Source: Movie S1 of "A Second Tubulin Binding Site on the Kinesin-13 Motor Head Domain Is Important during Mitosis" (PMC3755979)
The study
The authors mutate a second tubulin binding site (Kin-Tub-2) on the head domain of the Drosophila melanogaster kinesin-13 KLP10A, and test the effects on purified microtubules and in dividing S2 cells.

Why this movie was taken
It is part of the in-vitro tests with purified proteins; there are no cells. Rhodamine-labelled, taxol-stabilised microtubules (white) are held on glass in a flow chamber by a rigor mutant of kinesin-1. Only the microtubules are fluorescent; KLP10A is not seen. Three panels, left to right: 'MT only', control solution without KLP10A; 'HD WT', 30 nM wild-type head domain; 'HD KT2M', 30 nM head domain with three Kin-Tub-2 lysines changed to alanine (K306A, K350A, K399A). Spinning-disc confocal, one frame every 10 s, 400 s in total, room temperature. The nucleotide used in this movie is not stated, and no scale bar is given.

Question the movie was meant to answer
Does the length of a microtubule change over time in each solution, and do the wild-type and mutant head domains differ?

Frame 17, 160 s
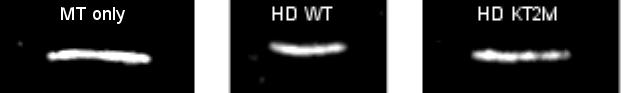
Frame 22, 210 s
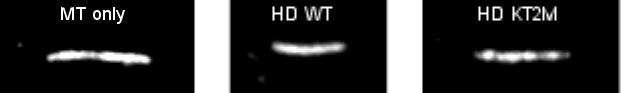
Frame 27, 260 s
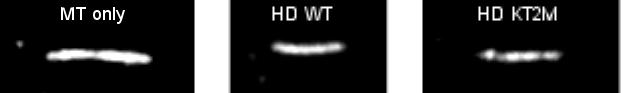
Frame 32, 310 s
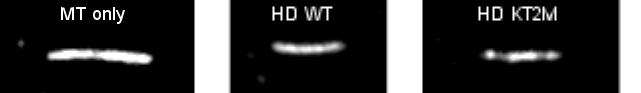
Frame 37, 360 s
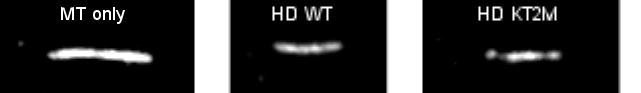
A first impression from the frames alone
An internal thin stretch grows mainly in one direction, into the main body, before the filament breaks. Seen: a notch beside the bright spot is already suggested at about 130-170 s, earlier than the 200 s in the notes. It deepens and lengthens until only a faint bridge remains at 350-360 s. The spot-side edge stays almost fixed while the body-side edge appears to retreat, and the adjacent body stays bright. Knowledge: kinesin-13s mainly remove tubulin from ends. Inference: the heads may be working from an end hidden inside the filament, either at a lattice defect or where one microtubule of an overlapping pair terminates, with the bridge being the remaining protofilaments or polymer. Removal in one direction from an internal site would differ from simple end shortening. One filament only, and bright signal is near saturation, so early thinning could be masked.

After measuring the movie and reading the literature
Gap inside one dissolving filament widens mostly one way
In the one filament shown with the mutant kinesin-13 head, an internal stretch faded and widened mainly into the main body before the small outer piece vanished; a second, hidden filament end being eaten away is the simplest but unproven explanation.

What cannot be shown comes first. There is one mutant filament and one event, no replicate in the only other movie, no polarity mark, and display data clipped at both ends. Cause, mechanism, dependence on the mutation and the number of microtubules are untested.

What is seen: kinesin-13s normally shorten microtubules from their ends. In this filament an internal stretch near the left end also fades until a faint bridge joins a bright spot to the main body; spot and bridge vanish together between 360 and 370 s. The widening is one-sided: the body-side edge moves 0.53-0.71 px per frame while the spot-side edge moves 0.02 +-0.03. Correcting for drift keeps the asymmetry. The method recovered simulated one-sided and symmetric widening, and gave only 2.6 px of false shift for a fixed gap. Notches in the head-free filament and elsewhere in the same filament did not open.

Several measurements go against a stronger reading. The claimed onset at 130-170 s is unsteady; lasting deepening begins at about 170-210 s. The body edge moved mostly in frames 24-31 and barely after the break. Its mean speed resembles the left end, 0.48 px per frame, but the right end was nearly still at that time. The spot shrinks to a diffraction-limited blob, so its fixed inner edge may reflect pinning or resolution, not directional tubulin loss.

I favour a hidden end of a second, overlapping or abutting microtubule, at about 50%. The left segment starts brighter and the step lies where the notch later opens. The sideways offset I first counted as support is no evidence: the head-free filament deviates by the same 0.95 px. A defect in a single lattice remains at about 25%, pinning at about 20%, artefact at about 5%.

The paper does not describe this. Fig. 2D uses lengths at 0 and 400 s only, so this break would be counted as shortening; one filament does not challenge the mean of 176. Fig. 3C shows microtubules joined through one protofilament, a possible but untested picture of the bridge.

The nearest paper, PMC9428548, reports internal breaks in about 70% of microtubules with an ancestral/MCAK chimera and about 5% with MCAK, followed by shortening at end-like rates. Left as new is only the gradual, one-sided thinning in one filament: a new case of a known kind, of modest interest.

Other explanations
1. One microtubule with a lattice defect or annealing joint, with tubulin lost mainly on one side: about 25%. For: internal opening, average end-like speed, internal breaks with other kinesin-13 constructs (PMC9428548). Against: initial brightness step at the site; the second notch did not open.
2. Both sides can erode, but the spot is pinned (rigor kinesin, an aggregate) or too small to resolve, so only one edge appears to move: about 20%. For: the spot becomes diffraction-limited while losing signal. Against: nothing decisive; it can also combine with the two explanations above.
3. Display or optical artefact (fixed faint gap revealed by bleaching, focus, clipping): about 5%. For: clipping, zeroed background, focus-like jumps (WT frames 5-7). Against: fixed-edge simulation gives 2.6 px only; other notches do not open.
4. Drift or sliding apart: a minor part at most. Drift-corrected body-side speed remains 0.43-0.70 px/frame.
5. Dependence on the mutation or on heads at all: untested with one filament per condition.

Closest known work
Nearest: PMC9428548 (passages opened). MCAK carrying an ancestral motor domain breaks GMPCPP microtubules internally (about 70%, n=47; MCAK about 5%, n=58), and they shorten from the new ends at a rate similar to original ends; possible pre-existing defects are noted. Same: kinesin-13, internal site, end-like rate. Differs: other protein and GMPCPP; gradual one-sided thinning before the break was not in the passages read. What is left as new: only this one-sided thinning with a bridge, in one filament.
PMC7611741 (passages opened): walking motors break GDP lattices; other motors.
PMC5576077 (passages opened): lattice integrity varies in stabilised microtubules; no kinesin-13 test found.
PMC7280784 (passages opened): photodamage and CLASP repair.
PMC5916938 (passages opened): KLP10A structures; no internal break found in the passages.
PMC10450741 (abstract opening only): KIF2A is a minus-end depolymerase; polar loss from a gap is imaginable, but the protein differs.

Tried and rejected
Onset at 130-170 s: not secure (ratio 0.94 at frame 17). Sideways offset as evidence for two microtubules: dropped, because the no-head filament shows the same 0.95 px deviation. Earlier estimate of 2.5 px drift: used a window with an eroding part; windows inside the body give less. Faint dot as drift marker: rejected, constant residue. Counting bridge levels: inconclusive. First edge script failed, rewritten. First nested fit did not converge, replaced by a check. At sigma 3.8-4.2, and late frames at 3.5, spot amplitude hits its bound or is implausible, so only slopes were used. No pixel size assigned.

